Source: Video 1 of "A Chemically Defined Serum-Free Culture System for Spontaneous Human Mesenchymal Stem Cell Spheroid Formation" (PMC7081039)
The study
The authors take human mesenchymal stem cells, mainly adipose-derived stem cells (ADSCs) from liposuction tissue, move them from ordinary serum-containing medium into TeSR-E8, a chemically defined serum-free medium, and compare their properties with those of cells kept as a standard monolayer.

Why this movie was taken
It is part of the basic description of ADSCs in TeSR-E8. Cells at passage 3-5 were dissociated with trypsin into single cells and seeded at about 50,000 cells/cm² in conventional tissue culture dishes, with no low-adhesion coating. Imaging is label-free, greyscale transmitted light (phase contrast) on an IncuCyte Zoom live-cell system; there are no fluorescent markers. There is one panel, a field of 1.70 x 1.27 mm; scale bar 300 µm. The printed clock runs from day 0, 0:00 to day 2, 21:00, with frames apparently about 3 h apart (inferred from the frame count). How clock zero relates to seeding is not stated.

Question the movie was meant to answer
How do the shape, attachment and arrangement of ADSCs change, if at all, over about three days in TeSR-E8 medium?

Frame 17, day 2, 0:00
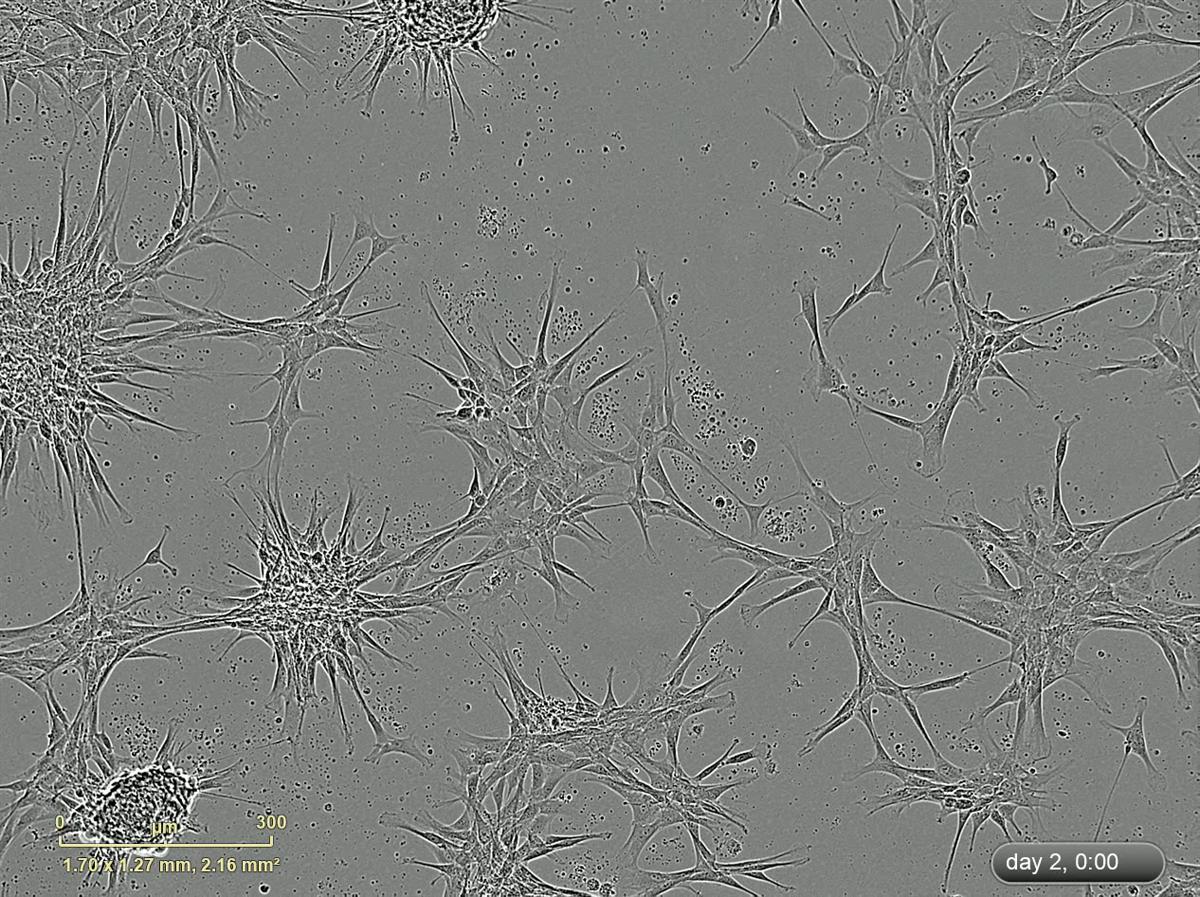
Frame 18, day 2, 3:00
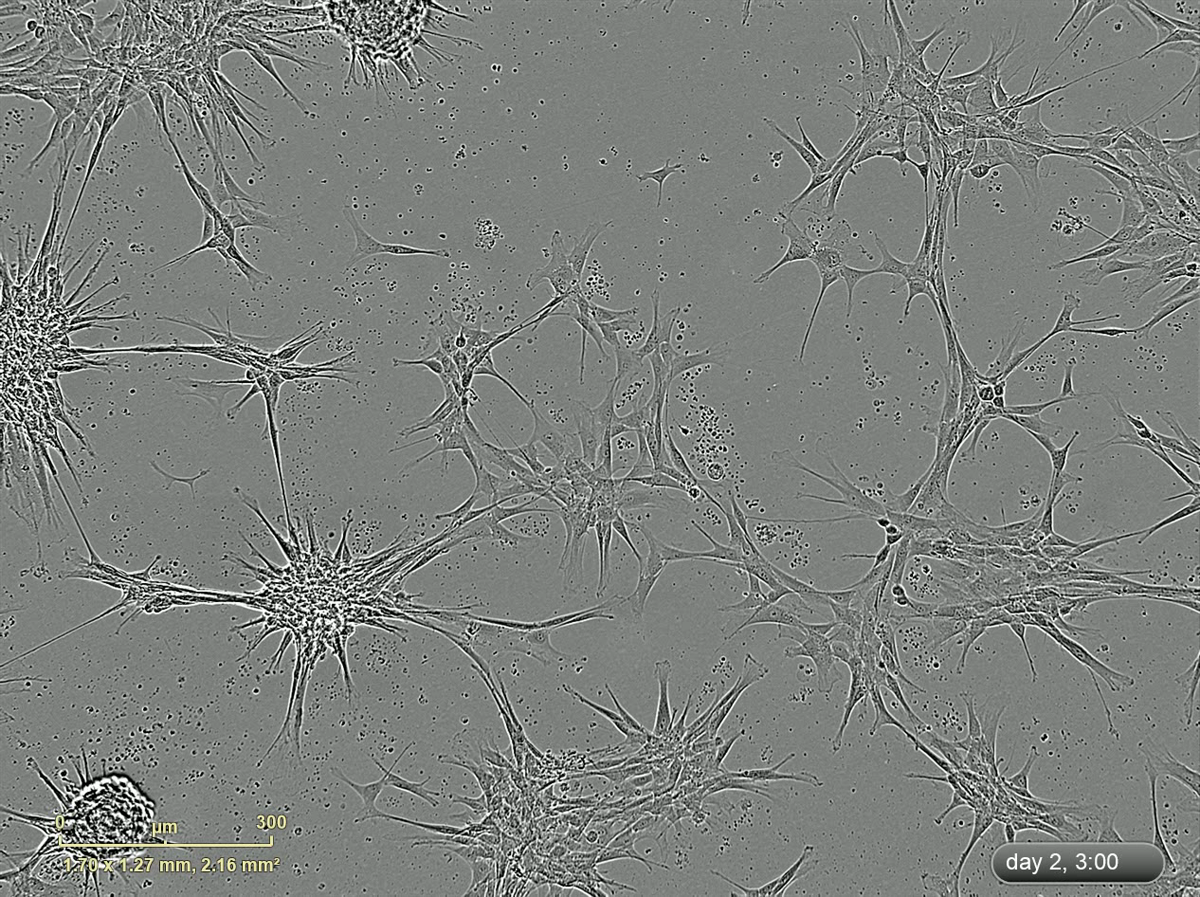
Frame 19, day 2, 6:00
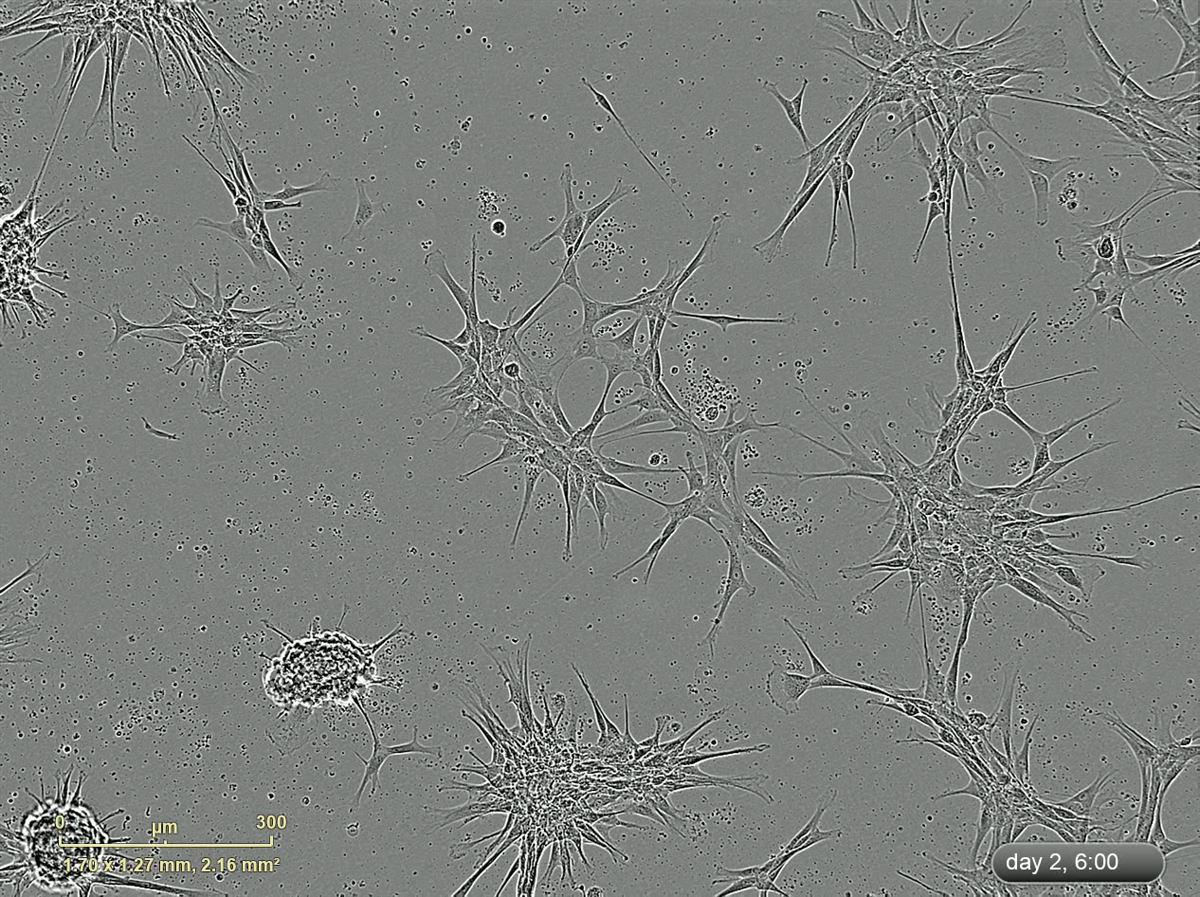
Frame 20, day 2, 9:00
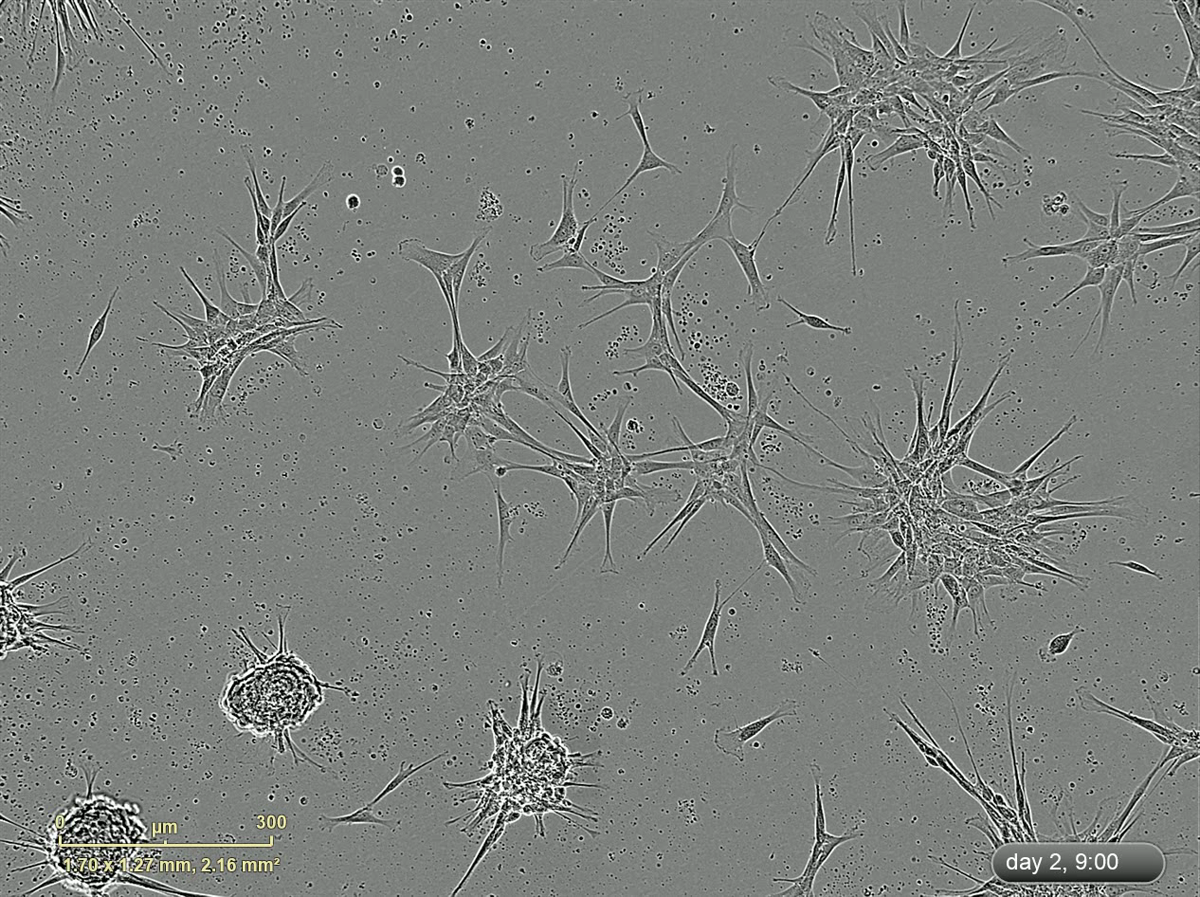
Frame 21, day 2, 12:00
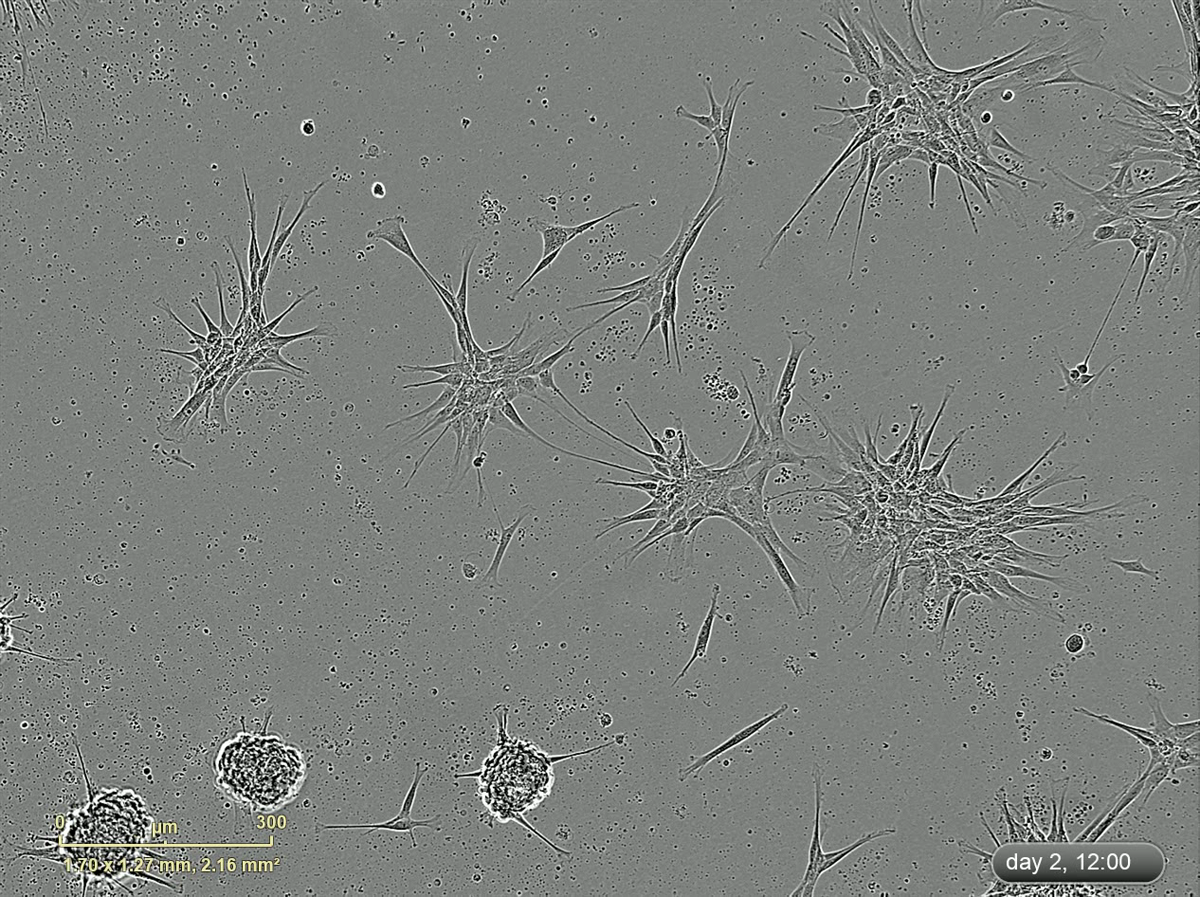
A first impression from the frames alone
Star-to-dome conversion advances across the field in order, from the formerly crowded side to the sparse side. Seen: in day 2 the conversions fall in spatial order. The lower-left aggregate is a dome by frame 17, the dense node by 19, the lower-edge star by 20-21, and the merged right-hand star only at 24, when a right-edge bundle also becomes phase-bright. The notes call aggregation asynchronous but do not describe this order. Inference: rounding could follow local age or crowding, since the left held the dense meshwork first, or it could propagate as broken bridges remove support from the next aggregate. Small stars between the domes stay flat, so any such wave skips groups that are probably below a size threshold. With about five events in one field, chance ordering is possible.

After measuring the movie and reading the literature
Left-to-right clump rounding: wave not shown
In one field, five fat-derived stem-cell clumps balled up roughly from left to right on the third day, but earlier clumps on the right had balled up first, small left-hand clumps stayed unrounded, and neither crowding nor a travelling signal could be shown to set the order.

The tests needed to call this a wave cannot be run or came out against it. There is one field, no second movie and 3 h sampling. The crowding explanation, which could be tested, did not hold up either.

What is seen is simpler. Adipose stem cells in TeSR-E8 knit into a net, gather into spiky flat stars, then ball up. On day 2 the lower-left aggregate is a dome at frame 17, the node beside it at 19, the lower-edge star at 20-21 and the merged right star at 24, with a right-edge bundle bright from 23. Nine of ten pairs among these five run left-first, one is tied; among seven large aggregates, 17 of 21 do. Stage shifts of about 32 px or less in frames 18-24 cannot create this.

The order is fragile. For the five, rho is 0.97, but allowing any direction p is 0.22; for seven, 0.064. Adding three small unrounded groups gives rho 0.40, and adding two right-hand clumps that were phase-bright on day 0 gives -0.12. Among four large left aggregates it is not significant (p 0.5). On day 0, left stars spread out again while a right-hand clump became a dome.

Cell cover also clears regionally, halving on the left around frames 18-21 and on the right at 22-24 or not at all, with one exception column. This made crowding my first choice. Yet earlier cover predicts rounding time weakly (rho -0.71, p 0.095, seven aggregates), and after allowing for position its partial correlation is -0.33 or +0.26 depending on radius, while position keeps 0.76 or 0.68. Two crowded small groups never became domes. I keep asynchronous rounding with regional differences as the likeliest account at about 45%, with chance at about 35%.

Broken bridges fit one pair: a strand from node to lower-edge star disappears as the node rounds, and the star compacts next. No strand to the right star is visible, the right-edge bundle brightens while bridged, and an early dome stayed round while attached. Contractility and adhesion were not measured.

The source paper describes net, retraction, rounding and coalescence, and Figure 1a shows them as single images per day without spatial timing; Figure 3 shows none. The nearest other paper, on serum-free MSC spheroids, reports aggregation and coalescence. What is left is an unreplicated ordering in one field.

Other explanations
1. Chance order among a few asynchronous events (about 35%). For: direction-free p 0.22 and 0.064; trend lost with small groups or day-0 clumps; not significant inside the left group. Against: 17 of 21 large pairs are left-first; cover loss is also regional.
2. Propagation by broken bridges (about 10%). Fits 1 pair examined: a D-E strand at 18 is gone at 19 as D rounds and E compacts at 20. Against: no E-H strand seen at 19-20; J is isolated from 19-20 but not a dome at 24; I is bright while bridged to K; clump A stays a dome at 8-14 joined to mesh. Rupture is neither necessary nor sufficient in these; 3 h steps cannot order rupture and rounding. That x outperforms cover leaves a positional cause open.
3. Another positional factor, for instance a well-scale gradient or size alone (about 10%). For: x survives allowing for cover; J, M and N stay flat. Against size alone: H and K are large yet late, and M reached 70k um2 when linked to neighbours, so size is poorly measured. A well gradient is untestable in one field.
4. Stage shift creating the order: not supported for frames 18-24.

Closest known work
Nearest: PMC7081039 (the source, opened): same star-to-sphere conversion and coalescence. Left as new: only a left-first order of five to seven aggregates in one field, not shown to be more than chance.
PMC6815607 (opened in passages): human MSCs in another serum-free medium form small loose spheroids on days 1-3 that coalesce on days 3-6; 72 h videos; no spatial order in passages read.
PMC11378474 (opened in passages): review of epithelial active wetting/de-wetting as traction against intercellular contractility; same physical class, epithelial; the primary papers it cites were not opened.
PMC10091738 (opened in passages): ADSC spheroid methods; no timing by position in passages read.
PMC7432906 (opened in passages): substrate adhesion alters MSC condensate stability; different setting.
PMC6525826 and PMC8229788: search results only, not opened.

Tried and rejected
Local crowding as a sufficient explanation: failed partial tests. Bridge rupture as trigger: one fitting pair, several counterexamples. Texture threshold as automatic dome detector: also marks bundles and dense stars. Whole-image phase correlation for drift: dominated by cell motion; an earlier debris match with a narrow search hit its limit near frames 11-13 and was replaced. Ten searches found no report of spatial order in rounding; they match titles and abstracts only.

